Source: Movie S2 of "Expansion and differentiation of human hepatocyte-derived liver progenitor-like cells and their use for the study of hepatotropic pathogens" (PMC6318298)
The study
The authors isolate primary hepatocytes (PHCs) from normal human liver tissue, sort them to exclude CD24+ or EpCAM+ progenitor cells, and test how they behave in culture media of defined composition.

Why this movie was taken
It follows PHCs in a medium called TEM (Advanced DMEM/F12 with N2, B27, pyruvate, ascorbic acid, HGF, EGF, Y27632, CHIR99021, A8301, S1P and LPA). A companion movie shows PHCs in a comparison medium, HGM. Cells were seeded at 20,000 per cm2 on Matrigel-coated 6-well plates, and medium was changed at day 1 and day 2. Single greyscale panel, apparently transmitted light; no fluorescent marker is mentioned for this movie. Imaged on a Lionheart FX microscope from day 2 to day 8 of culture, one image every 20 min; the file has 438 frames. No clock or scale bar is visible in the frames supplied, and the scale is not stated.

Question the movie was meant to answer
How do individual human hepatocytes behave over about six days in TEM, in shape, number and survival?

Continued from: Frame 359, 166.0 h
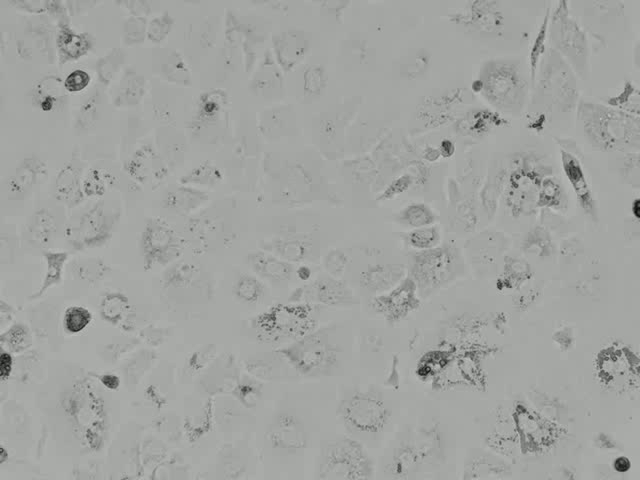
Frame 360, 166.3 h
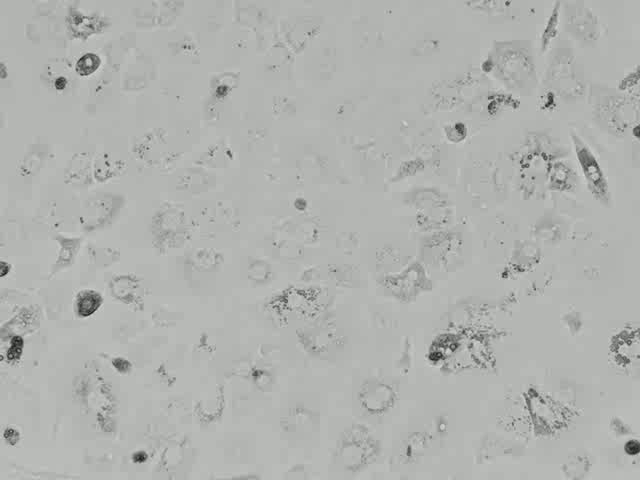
The two daughter hepatocytes near the centre are completing their re-spreading. Since 166.0 h they have changed from compact, rimmed ovals into paler, broader cells that still touch, with granules around pale, probably nuclear, areas. Continued adhesion and falling cortical tension after cytokinesis would explain this. From the first retraction of their flat parent at 165.0 h to two spread cells, the whole division takes little more than an hour by the recorded frames.

Their spread neighbours mostly hold their spacing. To the lower left of the pair, the angular cell broadens and pales, probably through renewed spreading. The formerly triangular cell is still attached, rounded and single, so mitosis remains unlikely.

Loosely held bodies keep shifting. The small round body among the central flat cells is gone from its place, with a similar one now farther up, and a dark body newly lies on a broad cell at the right; drifting is likelier than migration. The field has moved again, so the true interval may be longer, and fainter thin margins probably reflect altered contrast rather than cell loss. No new division or lysis is visible.

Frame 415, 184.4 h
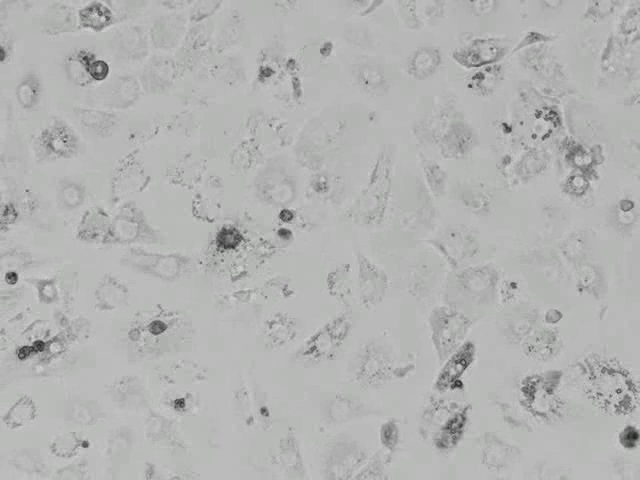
The hepatocyte culture keeps two populations: thin, motile cells that remain spread, and compact cells losing their hold. On the left, a large, dark oval cell rounds up between 172.2 and 175.2 h, has a blurred outline by 178.5 h, and by 184.4 h is a ragged body over a vesicle-filled flat neighbour. Adhesion failure followed by drift, probably in a dying cell, explains this better than mitosis because no daughters appear.

Near the centre, two flat cells round up separately, by about 170.5 and 173 h, stay single and then come together after 175.2 h. Equal-sized round neighbours alone are therefore not evidence of division; a single parent and joint re-spreading are needed. Near the upper edge a flat cell also contracts by 168.9 h and stays compact, single and dark. One probable division is visible, at the upper edge, where a cell rounded at 178.2 h is two at 178.5 h. That is far fewer than before, though weaker contrast may hide some.

On the lower right, a broad, dark mass contracts and resolves into two elongated, vesicle-rich cells by 181.5 h. Overlapping cells pulling apart is likelier than division, as no paired rounding is seen. A dark spindle at the right retracts by about 175 h into a compact cluster, while a triangular cell at the left lengthens, then shortens again, showing that polarity remains reversible.

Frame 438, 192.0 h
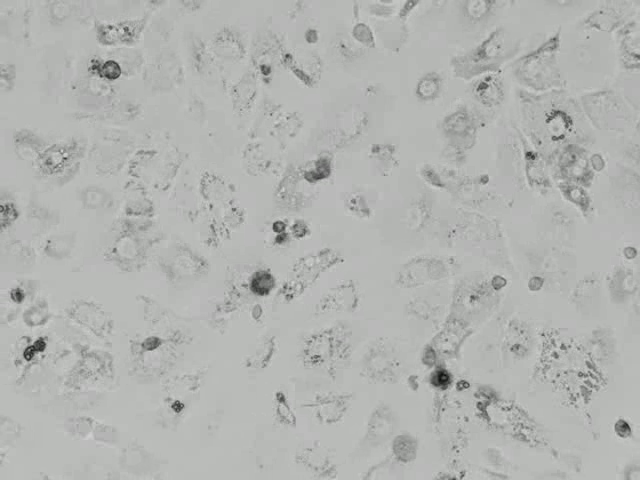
At day 8 the hepatocytes are still split between active, dividing cells and cells losing adhesion. In the left half of the field, three thin cells divide within about an hour: each draws its ring of granules into a dense round or oval body, then becomes two, at 188.4, 189.0 and 189.4 h, and the halves flatten and move apart. Thin cells therefore remain in the cell cycle, although their faint edges make mitosis easy to miss.

Below the strap-like cell, a dark, vesicle-rich spindle collapses between 188.1 and 188.4 h into a compact black body. It is still single and dark at 192.0 h, so death or failed attachment is likelier than mitosis. The ragged body noted at 184.4 h parts from its flat neighbour by 185.7 h. That neighbour survives and elongates, confirming that two cells had overlapped.

Next to the strap-like cell, a thin triangular cell rounds by 187.1 h and then stays pressed against it, still single, suggesting contraction with retained contact. The long curved central cell shortens into a bar by 191.0 h and is replaced by two small separate bodies at 191.7 h, either dividing or tearing, while its flat neighbour shrinks to a dark compact body, as a dying cell would. At upper right, a tapered cell broadens into a polygon, as renewed protrusion would produce.

Overall, the movie shows sustained survival, motility and repeated division alongside cell loss.

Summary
Freshly isolated human hepatocytes adapt to sparse, growth-factor-rich culture by attaching, spreading, becoming motile and then dividing repeatedly. At 48 h most are round or compact and full of vesicles. By 72.7 h many have become spindles or straps, and by 111.6 h tapered, long-tailed and crescent-shaped cells predominate among the motile ones. HGF-driven protrusion with weak ROCK-dependent retraction probably explains these forms, which are often reversible. After more than 40 hours of recording without a recognisable division, a probable one appears at about 90.5 h and a complete one at 95.5 h; more than thirty follow, most between 111 and 166 h. In each, a flat cell rounds, becomes two and both re-spread, usually within one to two hours, consistent with mitogenic signalling overcoming quiescence. Cells gather into islands that open and re-form, and many become broad and thin, with granules around pale, probably nuclear, areas. Loss runs alongside: loosely held bodies are cleared at 85.6 and 166.0 h, probably by medium changes, while other cells shrink, turn ragged or collapse up to 191.7 h.

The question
The movie answers this well for shape and proliferation. Compact, vesicle-rich cells (48.0 h) give way to elongated, motile cells (72.7, 111.6 h) and then to broad, thin ones (148.8, 192.0 h). Division is seen directly, with parent, equal pair and re-spreading daughters, for example at 95.5, 106.3, 111.9, 130.1 and 165.6 h; chromosomes are not visible. Fewer are found after 166 h, but three thin cells divide at 188.4–189.4 h. Survival is mixed: many adherent cells persist and some late spreaders were alive despite looking round, but others detach or collapse. Visible cell cover rises from about a quarter of the field to about 40% by 165.6 h, partly through spreading. In the companion HGM movie it does not rise, and the same search from 85 h onward finds no division, so the proliferation is associated with TEM. Field shifts, migration and faint margins prevent a reliable cell count, and without markers conversion to progenitors cannot be judged.

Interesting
First, large vesicles filling compact cells give way to fine granules around the nucleus in broad cells by 148.8–192.0 h. Some vesicle-rich cells divide into a loaded and a paler daughter (114.9, 140.6 h), so unequal sharing contributes; lipid use or loss of the mature metabolic state may add to it. The sharing is clear in these cells, the rest is a guess. Live BODIPY staining with albumin and CYP reporters would test it.

Second, two compact cells stayed rounded and single for many hours, unlike the brief rounding of dividing cells, yet ended differently. The formerly triangular cell re-elongated at about 168–171 h, so it was alive; the oval cell that rounded by 114.9 h darkened after 172 h and came loose. Non-division is fairly sure, the mechanism unknown. H2B imaging with phospho-histone H3 and a viability dye would separate arrest from failing adhesion.

Third, only some cells divide, and spreading and motility vary greatly. This could reflect isolation damage, zonation, ploidy, contaminating stromal cells or residual progenitors; in rat cultures a cocktail of Y-27632, A83-01 and CHIR99021 may expand pre-existing progenitors rather than convert hepatocytes (PMC9287679). That vesicle-rich cells divide here argues for hepatocytes but does not prove it. Lineage labelling before tracking, with endpoint albumin/vimentin staining, would help.

